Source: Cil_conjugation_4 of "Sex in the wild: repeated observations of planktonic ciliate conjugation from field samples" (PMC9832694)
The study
The authors collected seawater in the Cretan Sea (Eastern Mediterranean), at the port of Heraklion and at a coastal monitoring station, and looked for conjugation in planktonic ciliates, the sexual process in which two cells unite in a mating pair and exchange genetic material. Most samples were fixed and counted under an inverted microscope; some material was watched live.

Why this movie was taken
The file has no descriptive caption. It is most likely one clip of the live Strombidinopsis sp. mating pair taken from Heraklion port water on 25 September 2019, isolated on a petri dish and recorded under a Zeiss stereoscope at 40× magnification. No stain, fluorescent marker or genetic modification is mentioned for the live pair. Single panel, no labels, clock or scale bar; frame interval and the clip's place in the hours-long observation are not given. The paper does not identify the other objects in the field.

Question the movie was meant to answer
What do the two cells of an isolated mating pair do over time, in position, shape and internal appearance?

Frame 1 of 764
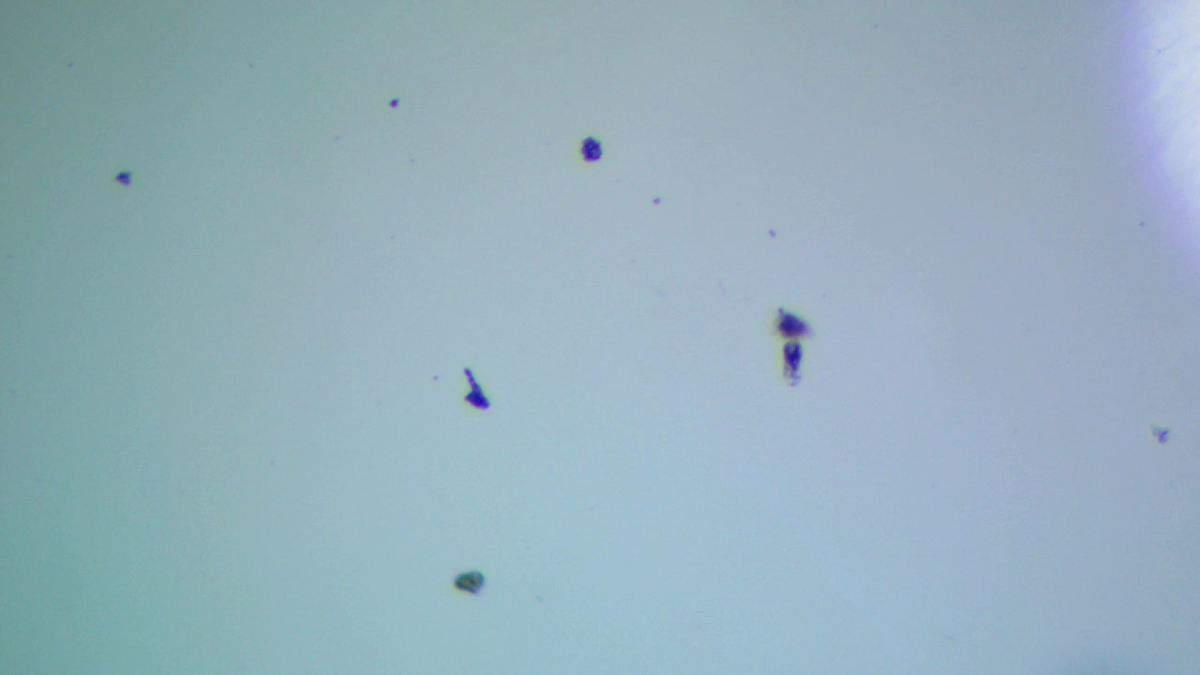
The system is probably a mating pair of Strombidinopsis, a naked planktonic choreotrich ciliate. Each cell normally swims and feeds with a ring of ciliary membranelles around its anterior mouth, while shorter ciliary rows run along the body. As in other ciliates, a polyploid macronucleus runs daily physiology and a diploid micronucleus holds the germline. In ciliate conjugation generally, partners fuse locally, their micronuclei undergo meiosis, and gametic nuclei usually cross the junction; the old macronucleus is later replaced. This recombines genes without directly adding cells. The pair must stay joined for hours, so the film tests whether it keeps swimming as one unit, and how the partners' shape and contents change.

At this moment the likely partners lie end to end, separated at most by a narrow, paler zone. One looks compact, broad and dense in this view, with hazy margins that could be beating membranelles or motion blur; the small knob at its edge could be part of the cell or debris. The other is elongated, with dense contents nearest its partner and a clearer far end. Without stain, density reflects thickness, cytoplasm and perhaps food vacuoles, so nuclei cannot be identified. One frame cannot prove fusion, since a cell touching debris could look similar; shared movement would be stronger evidence. The scattered other bodies remain unidentified.

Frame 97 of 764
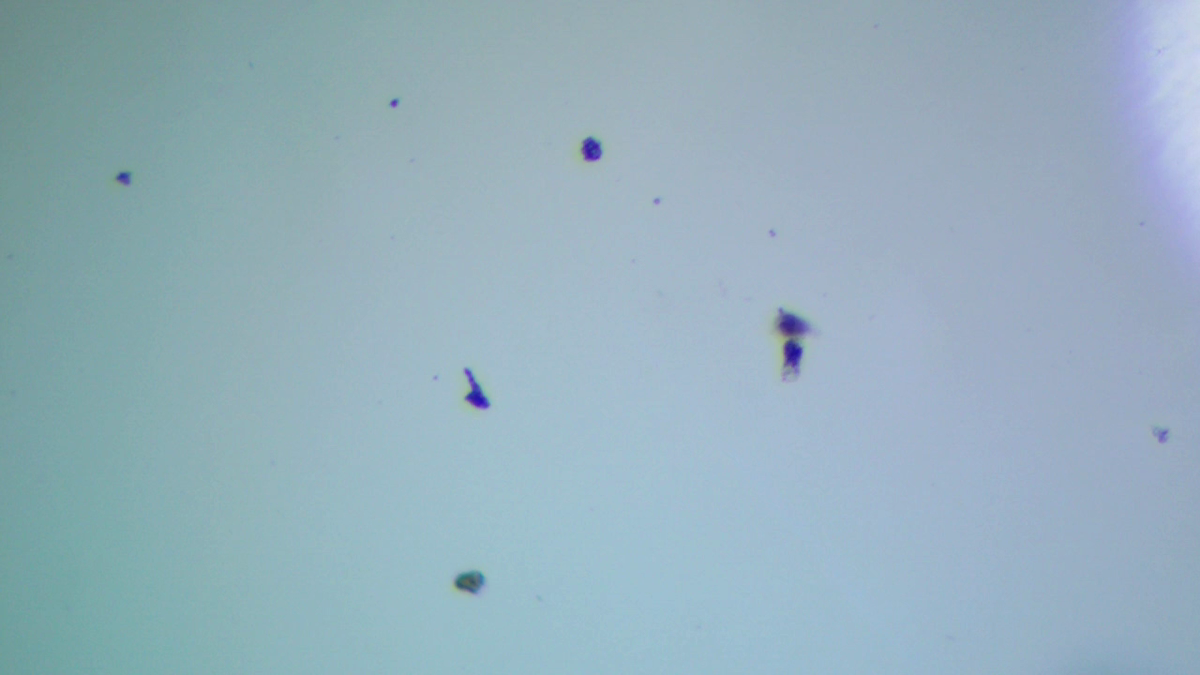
The likely pair stays in one place, so swimming is not carrying the two bodies across the dish as a unit, and the shared-movement test of fusion remains unmet. The broad body keeps its orientation, while its hazy flared side reaches out a little further as the interval goes on. Beating membranelles could do this without net travel if the cell is lodged or touching the dish, but individual cilia are not resolved. The knob at its edge stays exactly put, as attached debris would.

The elongated body changes more. Its dense contents become more concentrated near the junction, its far end is clearer, and the pale gap to its partner is narrower. A dark granule in the clear end travels from one side of the body to the other while the outline stays put. That points to rolling about the long axis, although contraction or cytoplasmic movement could add to it. The broad body shows no matching turn, so the two do not roll as a rigid unit, which suggests a loose or flexible contact. The clearer end may be thinner or vacuolated cytoplasm. Nothing here shows nuclear exchange, which would be invisible without stain at this magnification.

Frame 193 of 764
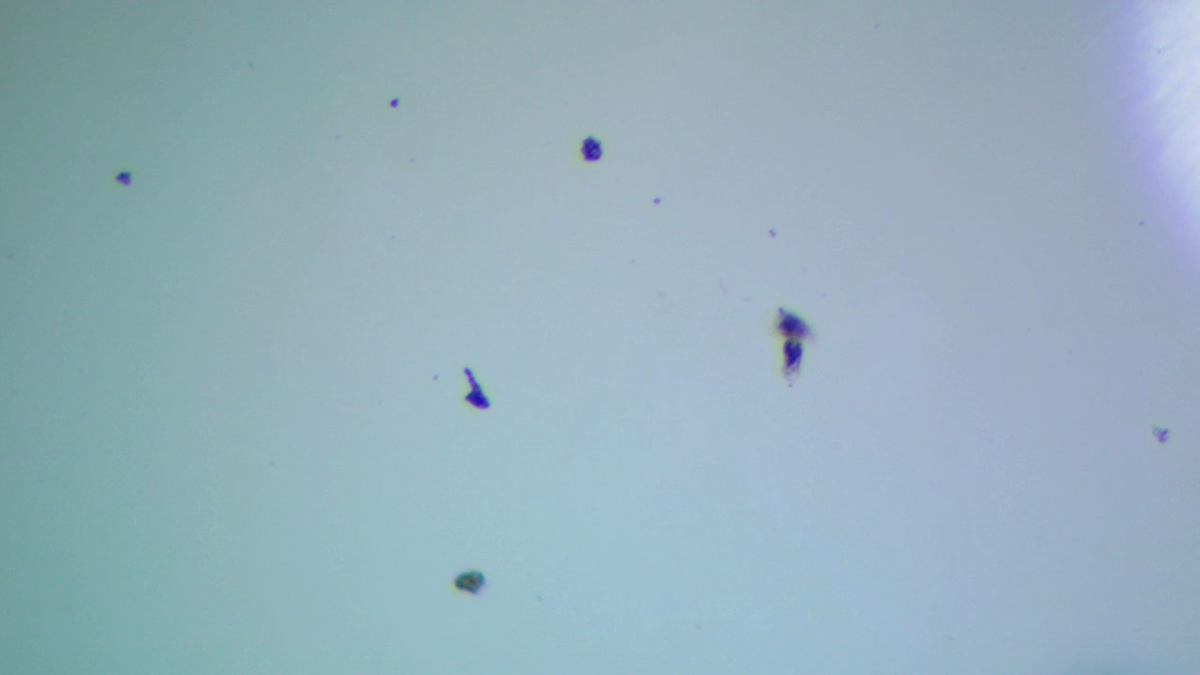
The elongated cell is alive and rolling about its long axis, in place, beside a partner that moves differently. Pale spots and V-shaped streaks in its dense contents come and go, and views from the first part of the film now return in the same order about 120 frames later. One-way turning at about one turn per 120 frames explains this better than cytoplasm being rearranged, so the earlier concentration of contents near the junction was probably mostly a change of view. Ciliary beating could drive such a roll.

The broad body does not share that cycle. Its flared side folds in early, spreads again and is now intermediate, which fits a cell rocking where it touches its partner better than lasting growth or shrinkage. The knob at its edge takes no part in the rocking, so it is probably attached debris.

The clear end of the elongated cell goes from blunt to tapered, and from early in the interval a small dark speck sits just beyond it in one fixed spot. It could be a tail-like tip on the rolling axis, mucus or debris stuck to the dish. Continued contact is compatible with conjugation, but does not show fusion or nuclear exchange.

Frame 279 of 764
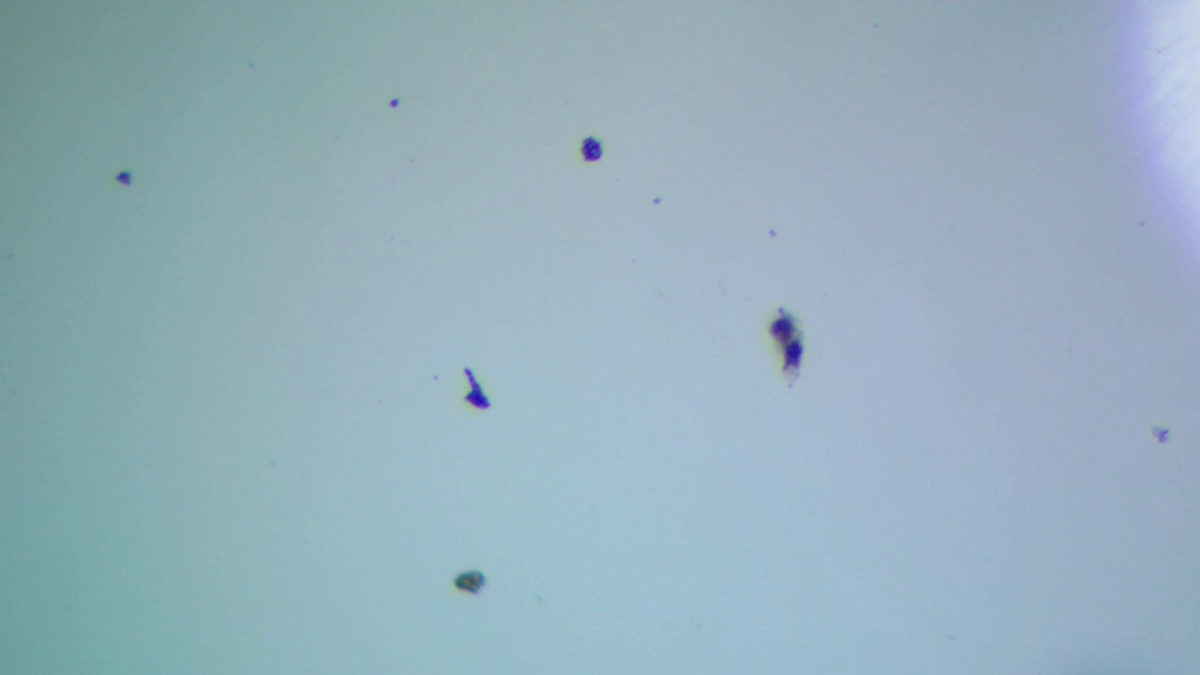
The two likely partners move independently: the elongated cell keeps rolling steadily about its long axis while the broad cell swings beside it. The elongated cell's internal views continue to come back about 117 frames apart, at the rate already set, and its outline hardly moves. Oligotrich relatives spin about the long axis as they swim (PMC4487692), so spinning without travel suggests a swimmer held by a tether or by contact with the dish.

The broad cell follows its own course. Its flared side draws in gradually, its mass lines up with the elongated body so that the pale gap is replaced by a continuous dark band, and then its bulk comes out on the opposite side, leaving the pair kinked. It then hovers there while its partner goes on turning, so this is a swing or bend and not one side of a shared roll. The knob and the speck beyond the clear end do not move with either cell, as expected of debris or points stuck to the dish.

One cell turning against another would strain a broad fused junction, so the contact here is probably pliable or loose. The closed gap may simply be overlap in this view and does not show cytoplasmic fusion.

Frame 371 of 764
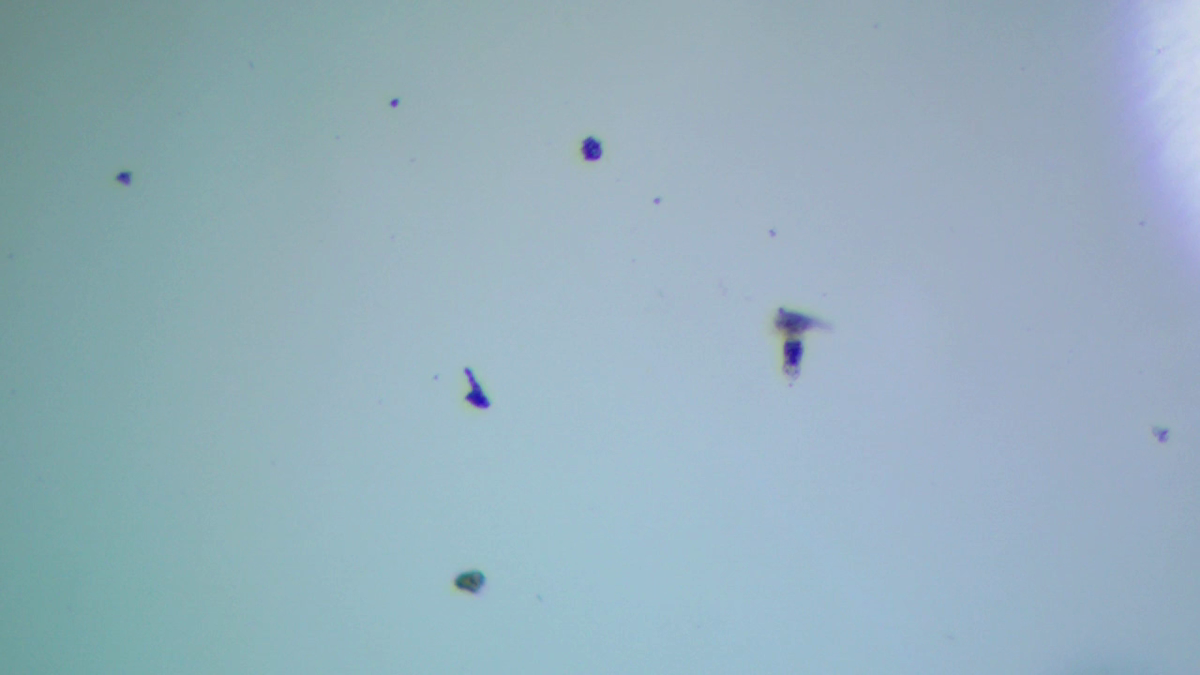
The broad cell swings to and fro across the end of its partner, probably driven by its own ciliary thrust while it is held at the contact. Early in the interval it opens out crosswise for only a few frames, then folds back into the kinked arrangement for much of the time, passing through an intermediate view. Around frame 339 its hazy, tapering end shows briefly along the opposite flank of the partner, so the swing carries it over or under the partner and past the long axis. It is now crosswise again, and the pale gap has returned, so the earlier closure was overlap and not evidence of fusion.

The elongated partner keeps rolling at the same steady rate, about one turn per 115 frames, whichever posture the broad cell takes. The squarer dense region it shows now is one of the views in its cycle, so nothing here demands that the two are mechanically coupled in rotation.

The tapering extension may be the cell's narrow end seen side-on, a spread membranelle zone or motion blur; its quick reversal argues against growth. The knob again takes no part in the swing.

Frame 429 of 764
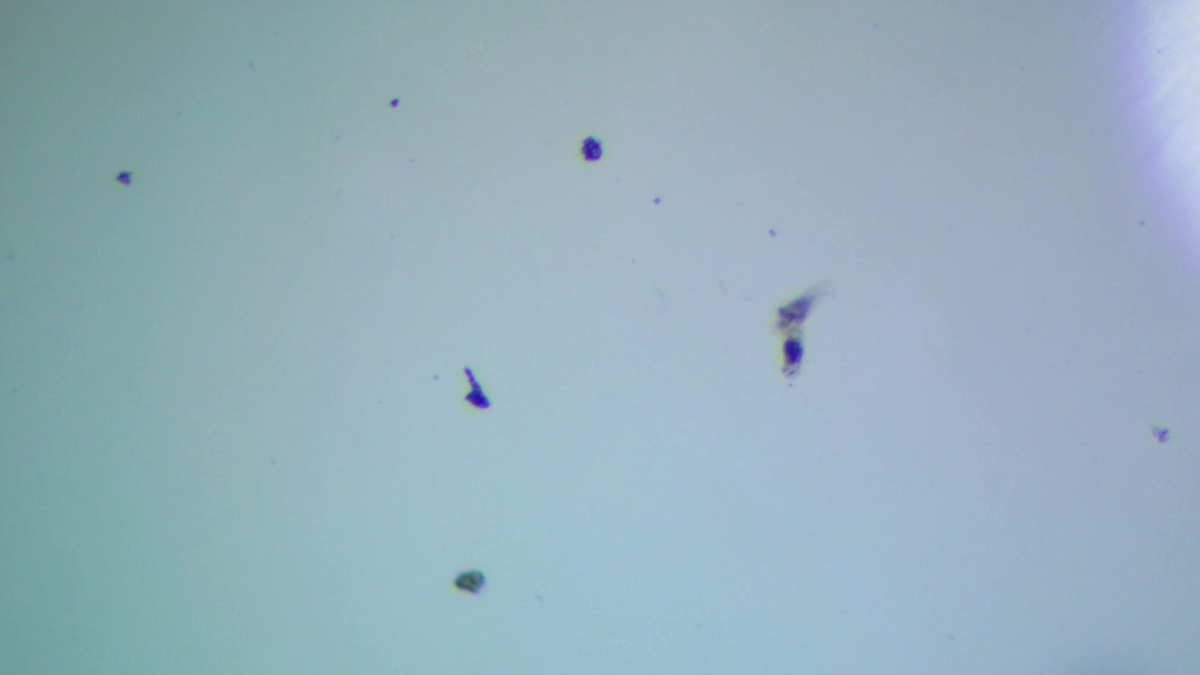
The broad cell swings much farther than before, so its joint with the elongated partner is probably flexible, more hinge-like than rigid. It first folds from crosswise toward its partner, then partly reopens and hovers there. Late in the interval it returns to crosswise and then swings abruptly outward, its hazy, tapering end now pointing away from the partner. Ciliary thrust against a tether could drive this, as could a brief bend of the cell, and the haze fits spread membranelles or fast motion.

The elongated partner stays put, as does the speck beyond its clear end, suggesting that it is the better-held member. It keeps rolling in place, which is probably why its dense contents now look rounder and more compact, although slight contraction could contribute. The knob also stays where it was, now overlapped by a corner of the swinging cell, so it is neither carried by that cell nor clearly its pivot; the hinge may lie nearer the junction.

The gap has widened, but faint material still spans it, so this is not clear separation. Fusion and nuclear exchange remain untested.

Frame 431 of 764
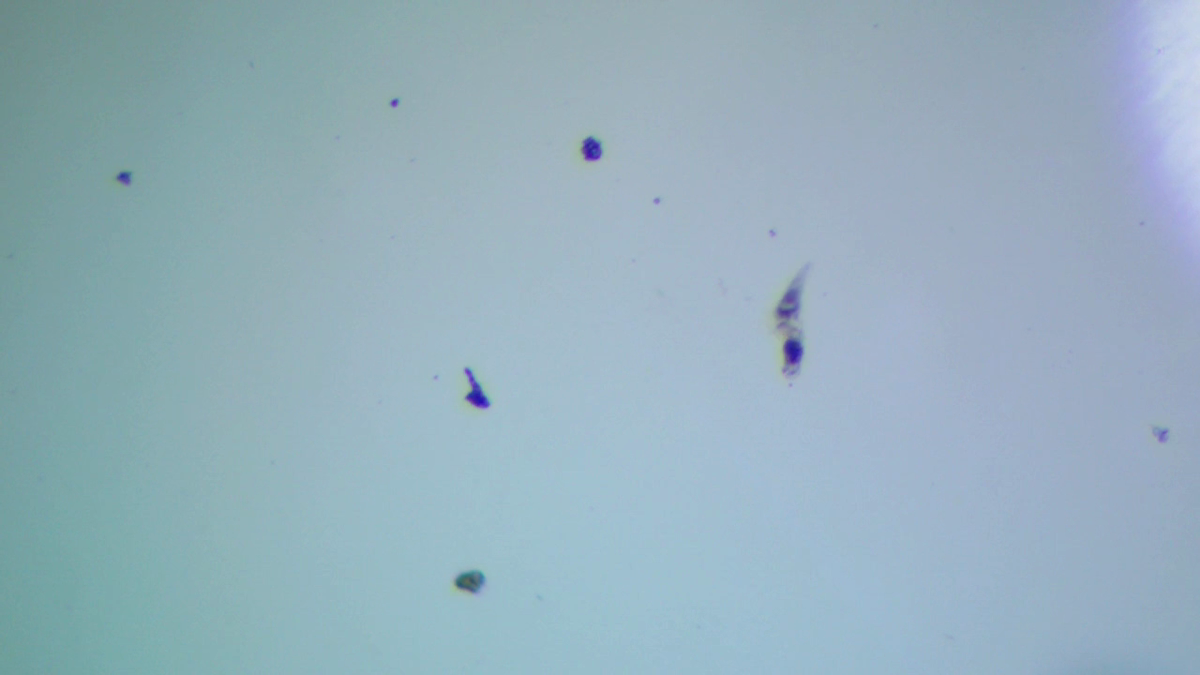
The broad cell nearly finishes its outward swing within two frames, turning by about 27 degrees until it lies roughly 20 degrees off its partner's axis. It turns about the junction, and the elongated partner and the speck beyond its clear end hardly move, which supports a flexible hinge there. Ciliary thrust against a held partner is the likeliest drive, although the cell may also have bent or tilted.

Now sharper, this cell is a cone with a long, narrow tip pointing away and its wide end toward the partner. Its compact, broad form in earlier views was therefore probably foreshortening or folding, and the tapering extension is part of the cell, not just membranelles or blur. Its apparent lengthening is too quick for growth.

In choreotrichs the membranelles ring the wide anterior end, and conjugants commonly join near their mouths, so this arrangement fits a mating pair. Pale, granular material still spans the junction. Part of it has kept the same place and pattern while the cell swung, which favours mucus or debris, while the part nearest the swinging cell could be its membranelles; fusion is not resolved.

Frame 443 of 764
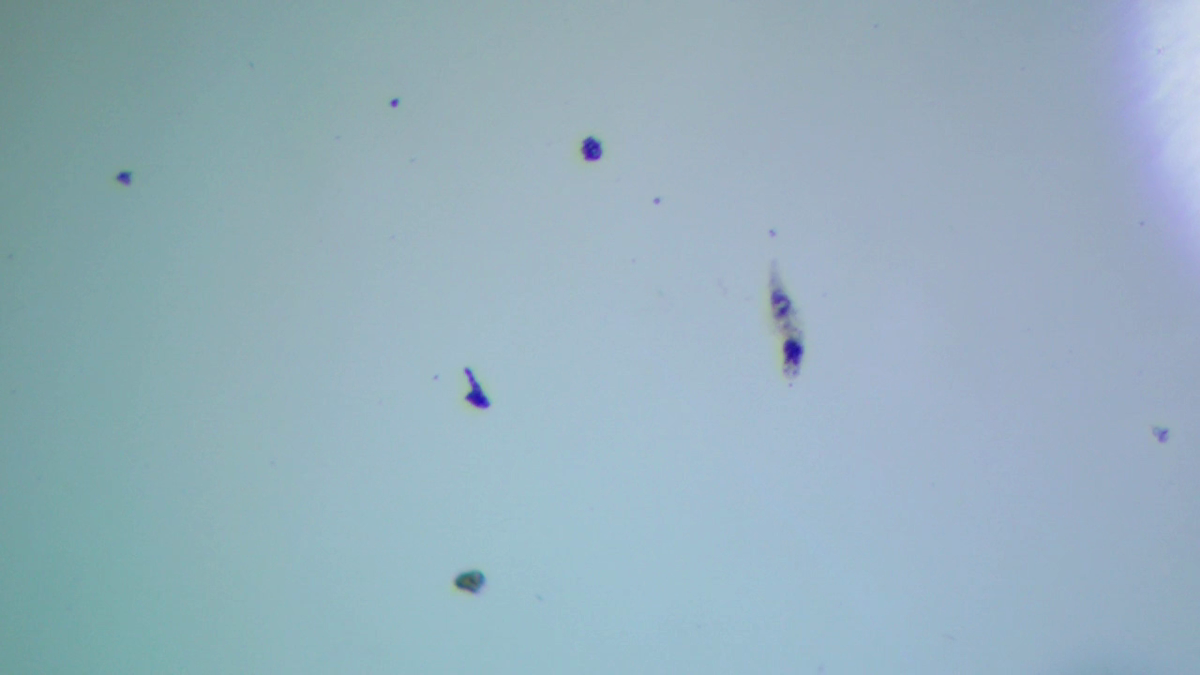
The tapered cell holds its outward posture with only a slight drift, then flicks by about 25 degrees past the pair's long axis within about two frames, so its narrow tip now leans the opposite way. The tip travels farthest and the wide end barely shifts, so the cell pivots near its junction, now shown to bend both ways. A hold followed by a flick suggests intermittent thrust, probably bursts or changes of direction in ciliary beating. Release of a sticking contact with the dish could look similar.

The elongated partner stays put, and the swing does not pull the cells apart. The granular, pale material at the straightened joint keeps its place on one side, so it may be mucus or debris lying there and does not by itself show a fused bridge.

The tapered cell's pale band becomes a pale spot partly ringed by dense contents during the flick, so this cell probably tilted or rolled as it swung; the spot could be a vacuole or part of the mouth region. Its banding had held almost unchanged through the preceding hold, while the partner's dense mass went on changing gradually and did not jump with the flick. The partner's change is therefore its own steady rolling, not a roll shared with the tapered cell.

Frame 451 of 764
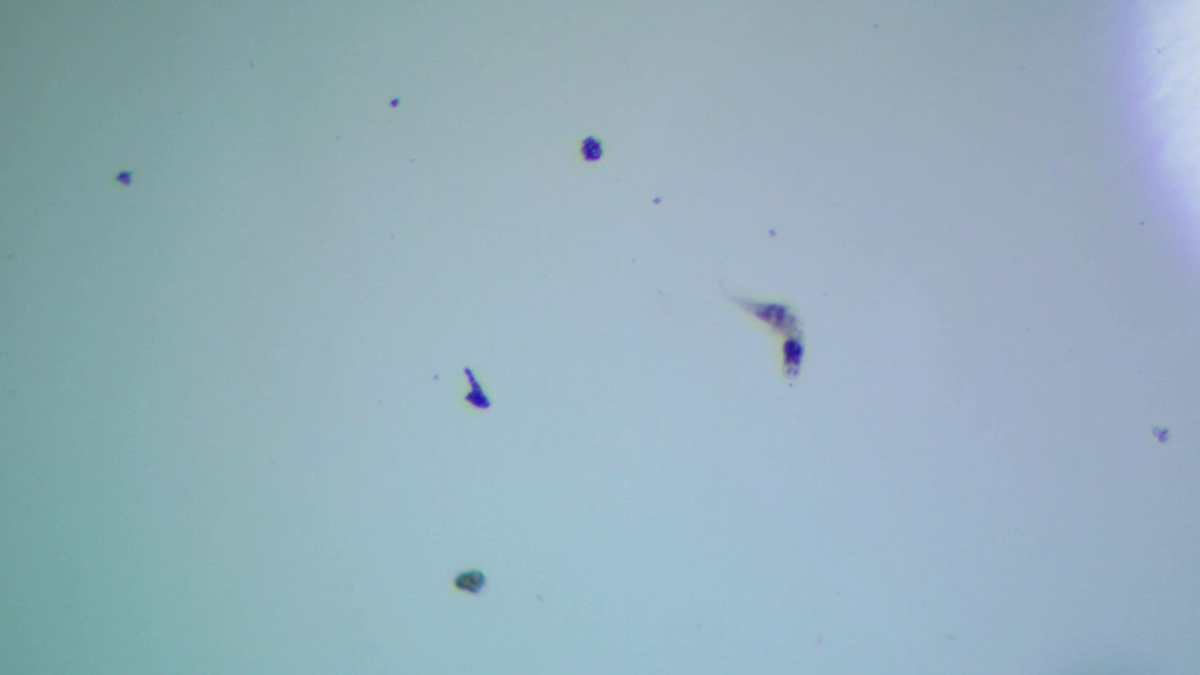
The tapered cell keeps swinging in the direction it flicked, heading back toward a crosswise posture, so straightening was a brief phase of its movement and not a step toward separation. It moves unevenly: it tilts further, slows almost to a halt, then swings by about 30 degrees in the last two frames. This again suggests intermittent ciliary thrust, although sticking to and releasing from the dish remains possible.

The elongated partner and its speck stay in place. The granular material now lies around the outside of the bend, but it has hardly moved; the cell's wide end bends past it. That makes it likelier to be mucus or debris at the joint than stretched cytoplasm. The wide end of the tapered cell does seem to curve, so the bend may be spread over soft cytoplasm or membranelles and not confined to a point. The narrow tip curves slightly back along the path of the swing, as a flexible tail dragged through water would; drive from nearer the wide end would fit that.

The pale spot now looks like alternating bands, probably because the cell has also rolled. Contact survives the strong bending, but fusion remains unproven.

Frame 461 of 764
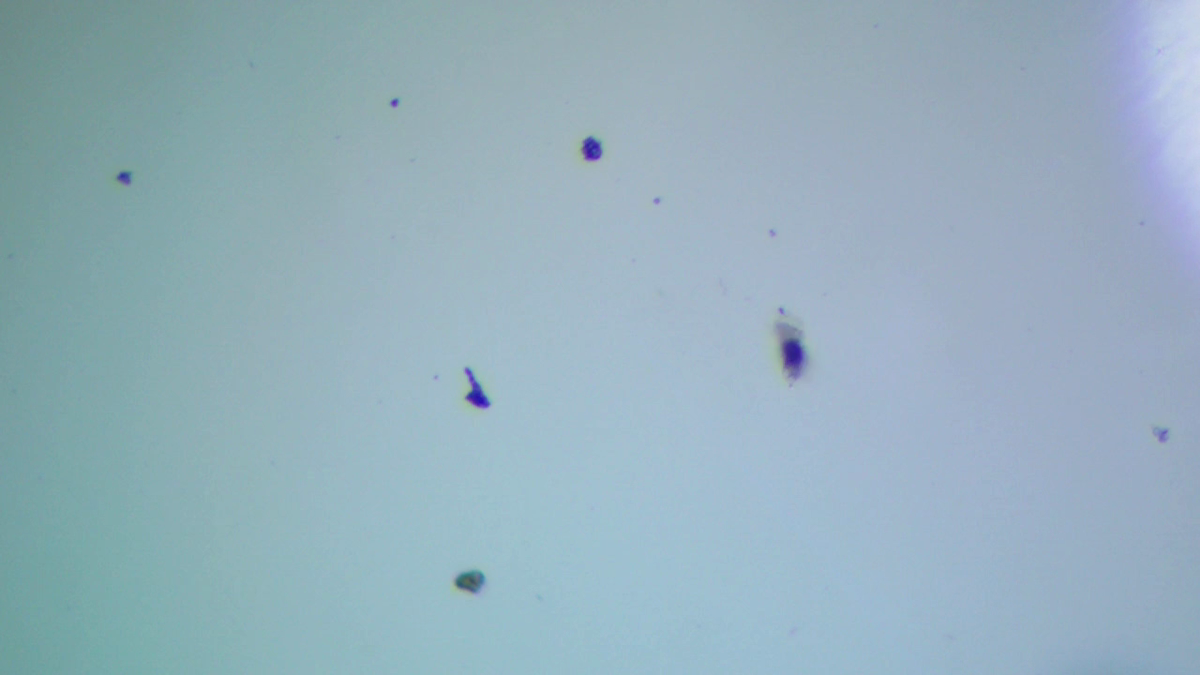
The tapered cell completes its swing by folding over or under its partner, so the contact probably works in three dimensions and not as a flat hinge. Its tip first sweeps past the crosswise position and back toward the partner. The cell then abruptly looks short and dense, as a cone pointing along the line of sight would, and within about two more frames it lies against the partner as one overlapping body with hazy sides. Foreshortening is likelier than contraction because the whole cell reorients, though both may contribute. Ciliary thrust remains the likely drive.

The partner and the speck beyond its clear end stay put. A pale, wedge-shaped area remains beyond the dense mass. It includes the granular material already seen at the joint, with perhaps some blur from the moving cell over it. No second cell appears free nearby, so overlap is likelier than separation, although the attachment itself cannot be seen.

The fold leaves the small knob standing alone where it has been all along, joined only to a faint strand. It is therefore separate material, probably debris or mucus, and not part of either cell. That strand and the granular material lie just where the cells meet, so the pair may have been caught on it.

